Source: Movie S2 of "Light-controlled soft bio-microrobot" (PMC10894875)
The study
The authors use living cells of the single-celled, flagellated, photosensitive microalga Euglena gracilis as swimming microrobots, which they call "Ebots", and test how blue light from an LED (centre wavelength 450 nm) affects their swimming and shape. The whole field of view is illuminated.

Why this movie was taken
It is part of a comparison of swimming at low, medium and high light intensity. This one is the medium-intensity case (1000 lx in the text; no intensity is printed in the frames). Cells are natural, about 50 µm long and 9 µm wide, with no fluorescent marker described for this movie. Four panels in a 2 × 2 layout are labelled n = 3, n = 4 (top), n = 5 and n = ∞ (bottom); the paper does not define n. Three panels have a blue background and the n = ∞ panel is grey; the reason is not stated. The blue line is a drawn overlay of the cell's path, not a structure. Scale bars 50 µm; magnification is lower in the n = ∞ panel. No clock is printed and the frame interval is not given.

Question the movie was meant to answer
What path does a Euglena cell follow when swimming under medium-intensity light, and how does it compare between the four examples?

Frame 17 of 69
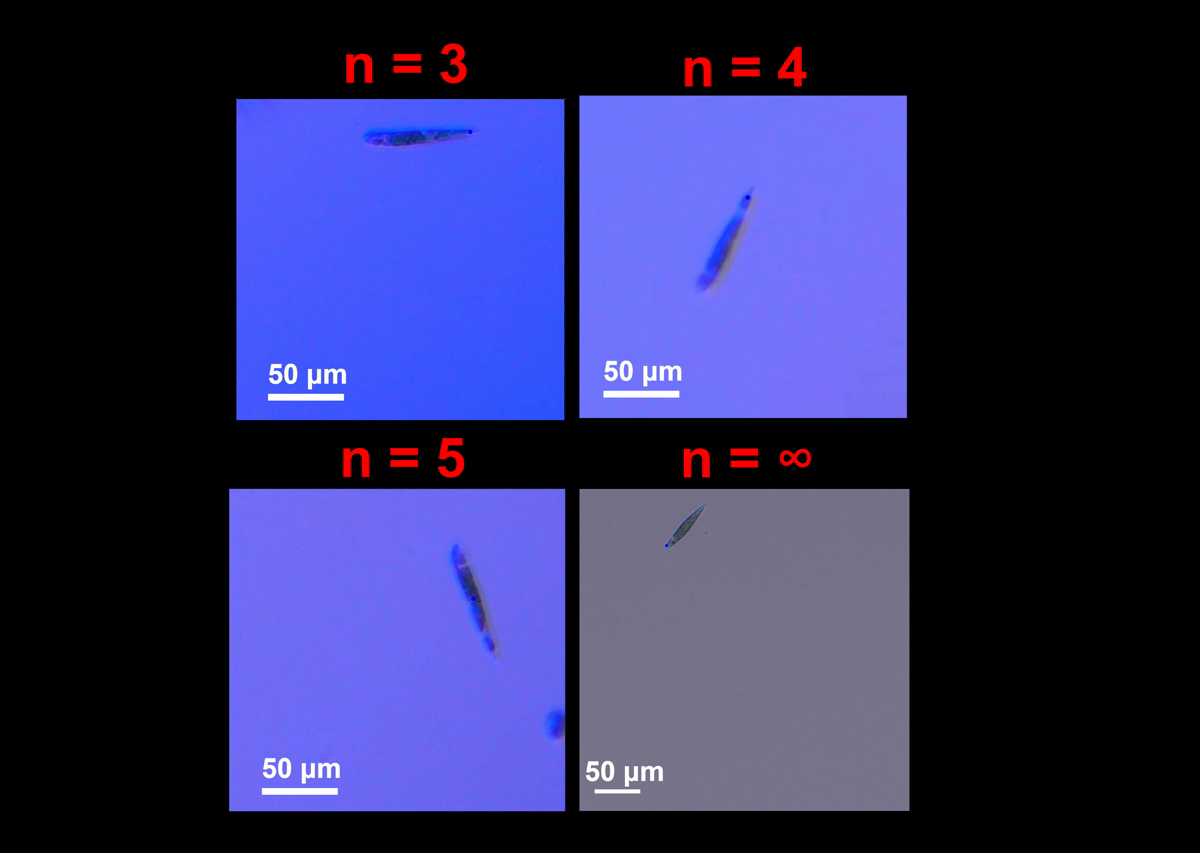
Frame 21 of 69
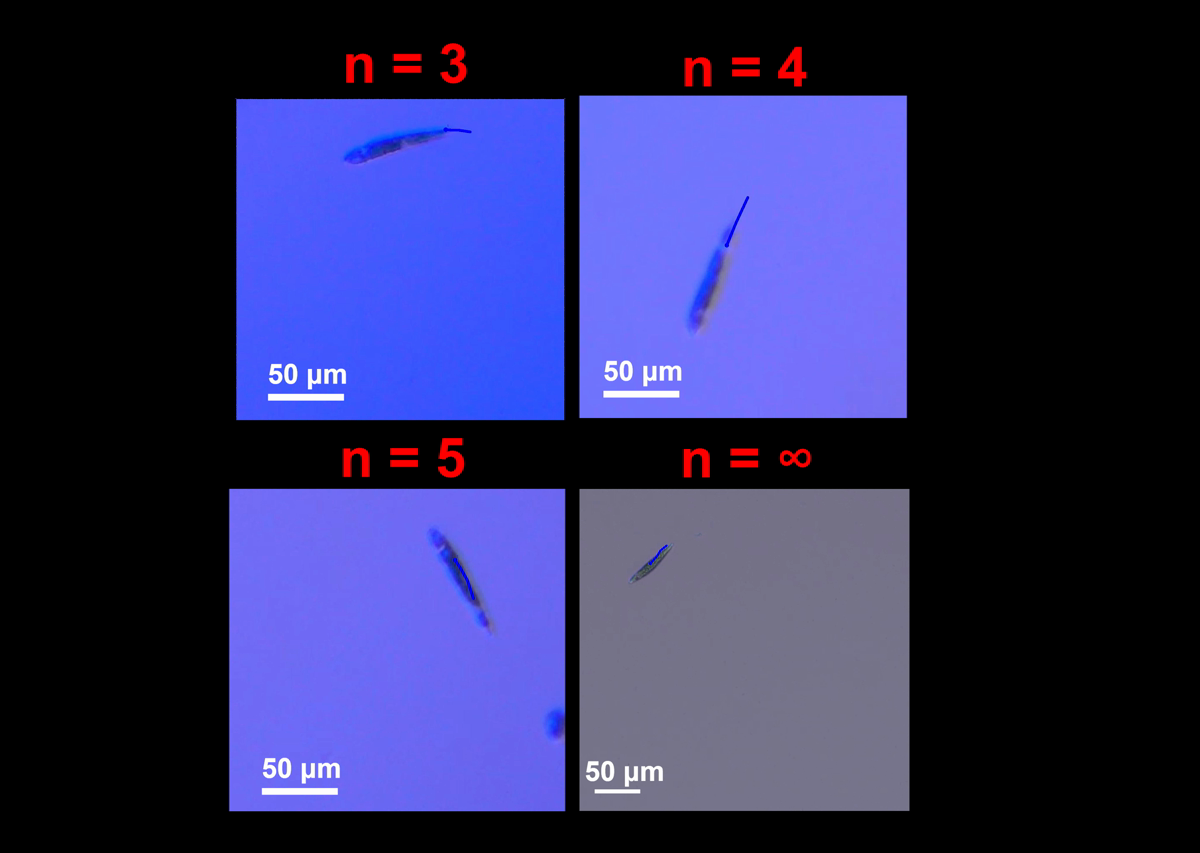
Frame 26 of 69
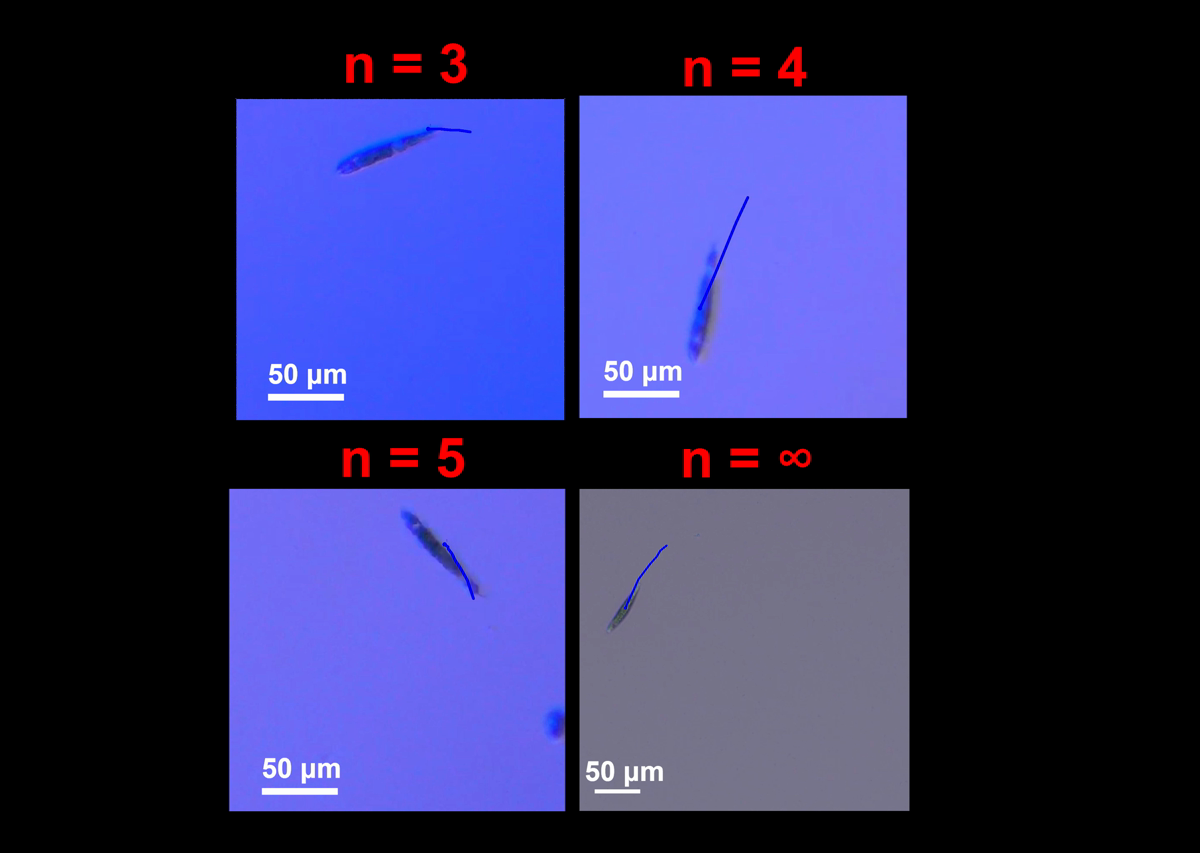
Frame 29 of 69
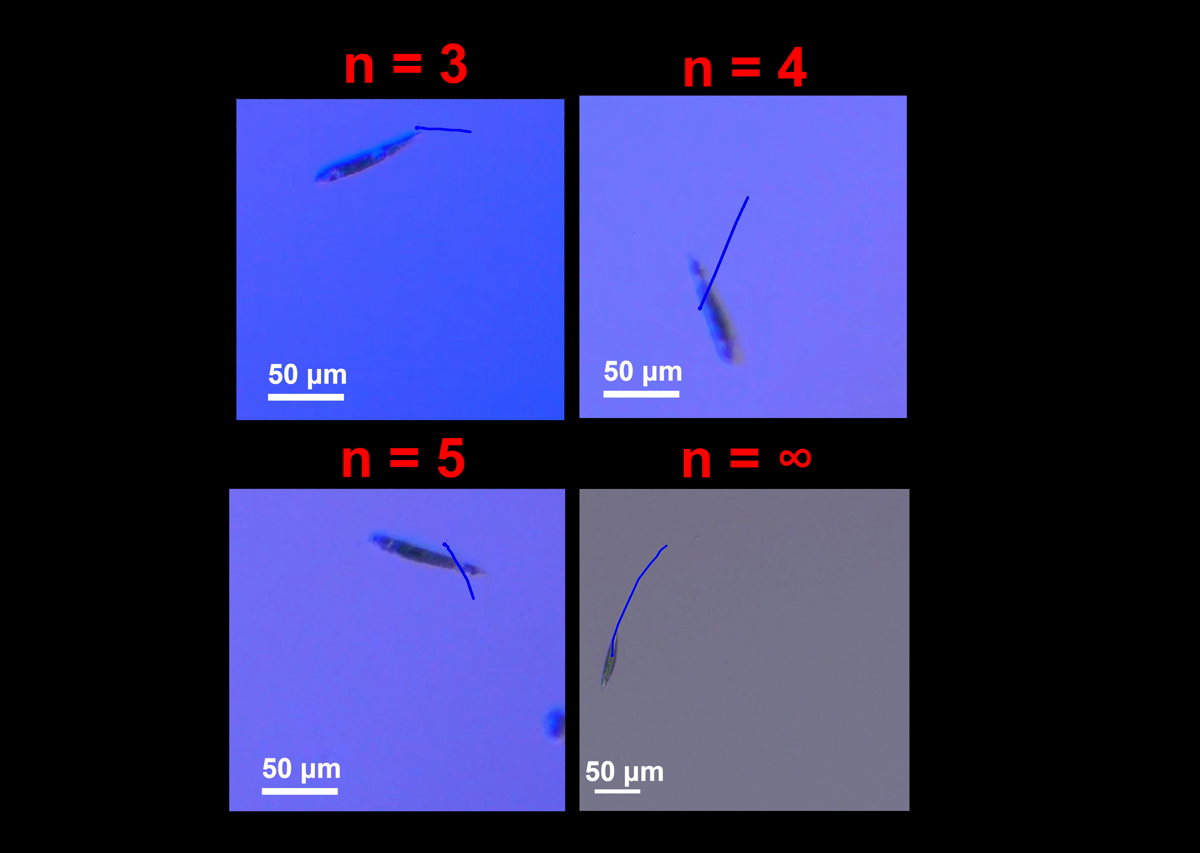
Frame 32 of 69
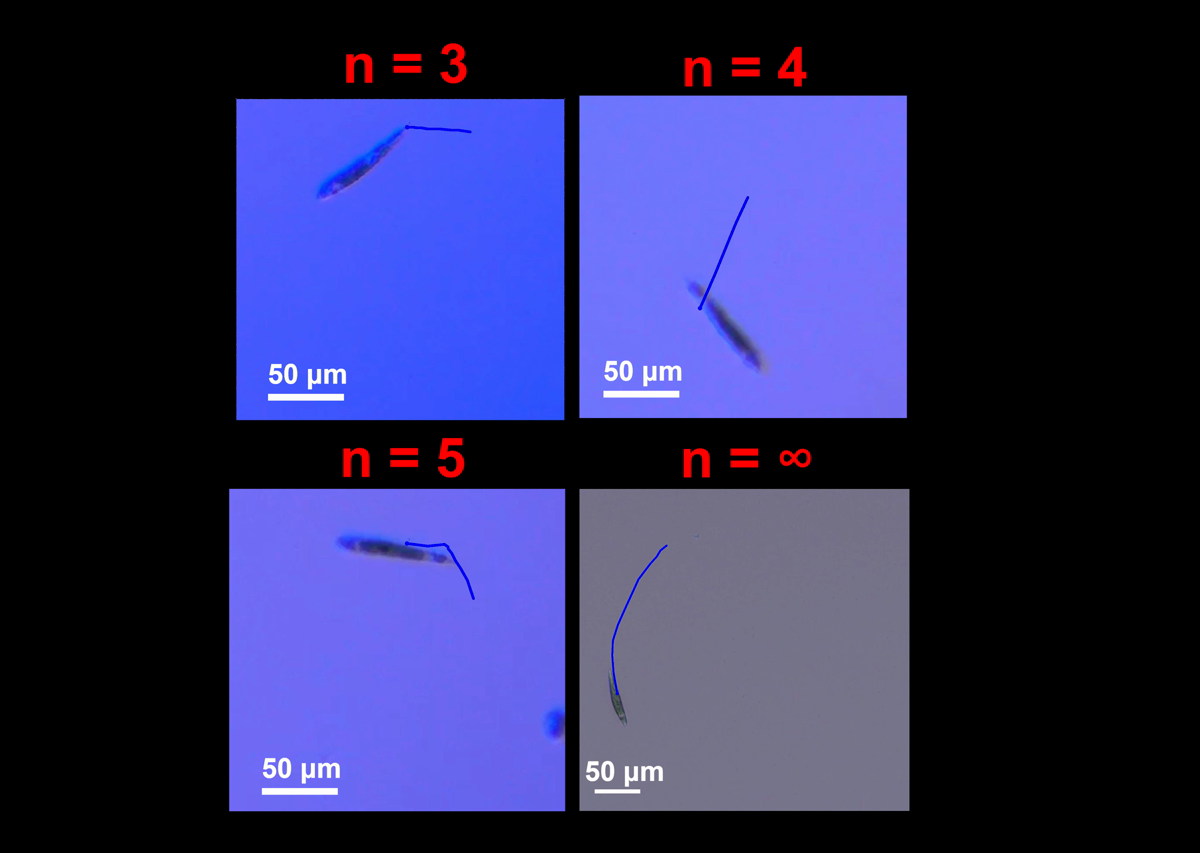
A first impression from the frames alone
The 'circle' may be a polygon of about 13–16 small corners, one per body roll, so n may only reflect the angle turned per roll. Seen: the n = ∞ cell does not turn smoothly. It repeatedly tips back by roughly 10–15° and then swings forward by more, about once per 60 µm of travel. Its loop is about 270–310 µm across, so a full turn would hold roughly 14–16 such events, averaging about 22–26° of net turn each. Completed corners in n = 3, 4 and 5 lie about 45–60 µm apart along the cell centre's path, a similar spacing. Established: other work gives about 50 µm of swimming per roll and roughly 20° per turning beat (PMC11588070). Inference: all four paths could share one clock, the roll, and differ only in how many turning beats occur per roll: about one for n = ∞, three to four for n = 5, four to five for n = 4 and about six for n = 3. Steering would then come in steps, and one beat per roll would set the highest polygon order, which would look like a circle. Caveats: the n = ∞ wobble is sampled by only about three distinct frames per cycle, individual cycles vary widely in net turn, and this cell's light is uncertain.

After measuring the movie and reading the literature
Circling Euglena wobbles; small corners not proven
One Euglena cell swimming in a wide circle rocks back and forth as it turns, but the movie has too few frames per rock to tell a ring of small corners from ordinary corkscrew swimming along a curve.

The tests that would decide this cannot be run here: neither flagellum nor eyespot was followed, and three frames per cycle cannot separate stepped from smooth turning. What remains is one circling cell.

That cell does not turn smoothly. With repeated frames removed, it tips back about 15° and then swings forward by more, 11 times in roughly 13 cycles, over 803 µm of path and 305° of turn. Changing the segmentation threshold moves the angle by a median of 0.4°, so the rocking is real.

Its meaning is not settled. Euglena swims as a helix, and a helix on a curved path tips backwards and forwards by itself. The low-light cell of Movie S1 rocks by about 3.5° every 33 µm while going nearly straight. A purely forward staircase of corners gives no backward tips; a smooth curve plus helix does. The circling cell rocks three times more strongly, which leaves room for an active part.

The count is insecure too. Steps of 20.6 µm confuse a 62.5 µm rhythm with one of 30.7 µm. Two fits tie and one favours the longer. The shorter agrees with the low-light cell and with the scalloped circle of Fig. 2d-IV, about 32 µm per lobe by hand, and would mean 12° per roll, under one published beat. The longer agrees with the polygon corners: 10 gaps in 4 cells, 63 ± 8 µm, including a well-sampled cell in S1. I leave this open.

The ladder of beats finds no support. Turn per cycle runs from -10 to 64°, and 5 of 13 values lie near a multiple of 20°, no more than chance; simulation shows so few cycles could not exclude it. Circle and polygons may share a distance, but their intervals in displayed frames differ three- to fourfold. The circling panel is also much less blue, so its light may differ.

PMC11588070 already says that Euglena makes one or no turning beat per roll, more for larger corrections, about 20° each. The source paper attributes different polygons to different turning angles and plots the wavy circle. Supplementary figure images could not be opened, nor could two key earlier papers. Only the label of the circle as the one-beat polygon is left, and this movie cannot test it. High-speed recording of eyespot and flagellum in a circling cell would.

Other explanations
1. One small turning event per roll on top of the helical wobble, ~24° each (the reader's idea): about 25%. For: mean 24° is near the published ~20° per beat; 62.5 µm matches 63.3 ± 7.7 µm for 10 corner gaps in 4 cells; S1 medium, ~7.5 samples per 64 µm, shows small backward steps (3-9°) before several corners. Against: wide spread, no clustering, aliasing, weaker blue background, no flagellum visible.
2. Aliasing, true wobble ~31 µm and ~12° per roll: about 35%, overlapping either account. For: folding gives 30.7 µm; the low-light cell has 33.5 µm; Fig. 2d-IV shows a ~320 µm circle with lobes ~32 µm apart, some 30 in all by my hand count. Against: the smoothed-arc fit favours 62 µm, and simulations on those arc positions, with the true step positions assumed known, pick the right period in 91-93% of runs; the other two arc definitions tie. It is unknown whether Fig. 2d-IV is this cell.
3. Segmentation or overlay artefact: <3%.
4. Curvature from a surface or cell asymmetry rather than the light response: about 15%, overlapping the best explanation. PMC9986316 finds long-time Euglena orbits curve even in homogeneous light, but with R about 1000 µm against ~150 µm here.
5. Ladder of 1, 3-4, 4-5 and ~6 beats per roll: not observed, just measured angle divided by 20°.

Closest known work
PMC11588070 (opened), nearest: E. gracilis rolls at ~1 Hz at ~50 µm/s; per roll it makes 'a single correcting turning beat or none at all', multiple beats for larger corrections; ~20° per beat; two beat states account also for polygonal search. Differs: stated for negative phototaxis; passages read do not call a circle the one-beat polygon.
PMC5325543 (opened, passages): continuous circular swimming in blue light, fast cells (>120 µm/s) mostly circling or straight. No polygon order or per-roll angle in passages read.
PMC9986316 (opened, passages): helical motion averaged out; 10 s-averaged orbits curve clockwise, R about 1000 µm; cites polygonal orbits after a light step.
PMC10894875 (source): plots the scalloped circle.
PMC8075587 (listing only): beat mechanics.
Not readable: Tsang et al. 2018, Nat Phys (not found), the original polygon paper, which may contain the circular limit; Rossi et al. 2017, PMC5740643, helical trajectories (not in the open collection).
Left as new: only the untested label of the circle as the one-beat polygon.

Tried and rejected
First segmentation lost the cell near the scale bar; replaced by a text mask. Pure staircase rejected. 20° clustering: none found, but too few cycles to detect it. Phase of lateral shift against body angle as an alias test: uninformative (lateral amplitude 1.6 µm, permutation 95% 1.8 µm; the low-light control has the opposite sign from simple kinematics). My first period scans excluded periods below 42-45 µm and so could not see the alias; rescanned from 22 µm. Post-spin unlit swim in S1: cell still reorienting. End-of-track corner peaks (n=3 at 206 µm, n=5 at 274 µm, S1 medium at 313 and 351 µm) were not counted; leaving out the S1 ones removes gaps of 27 and 38 µm, which would widen the spread.

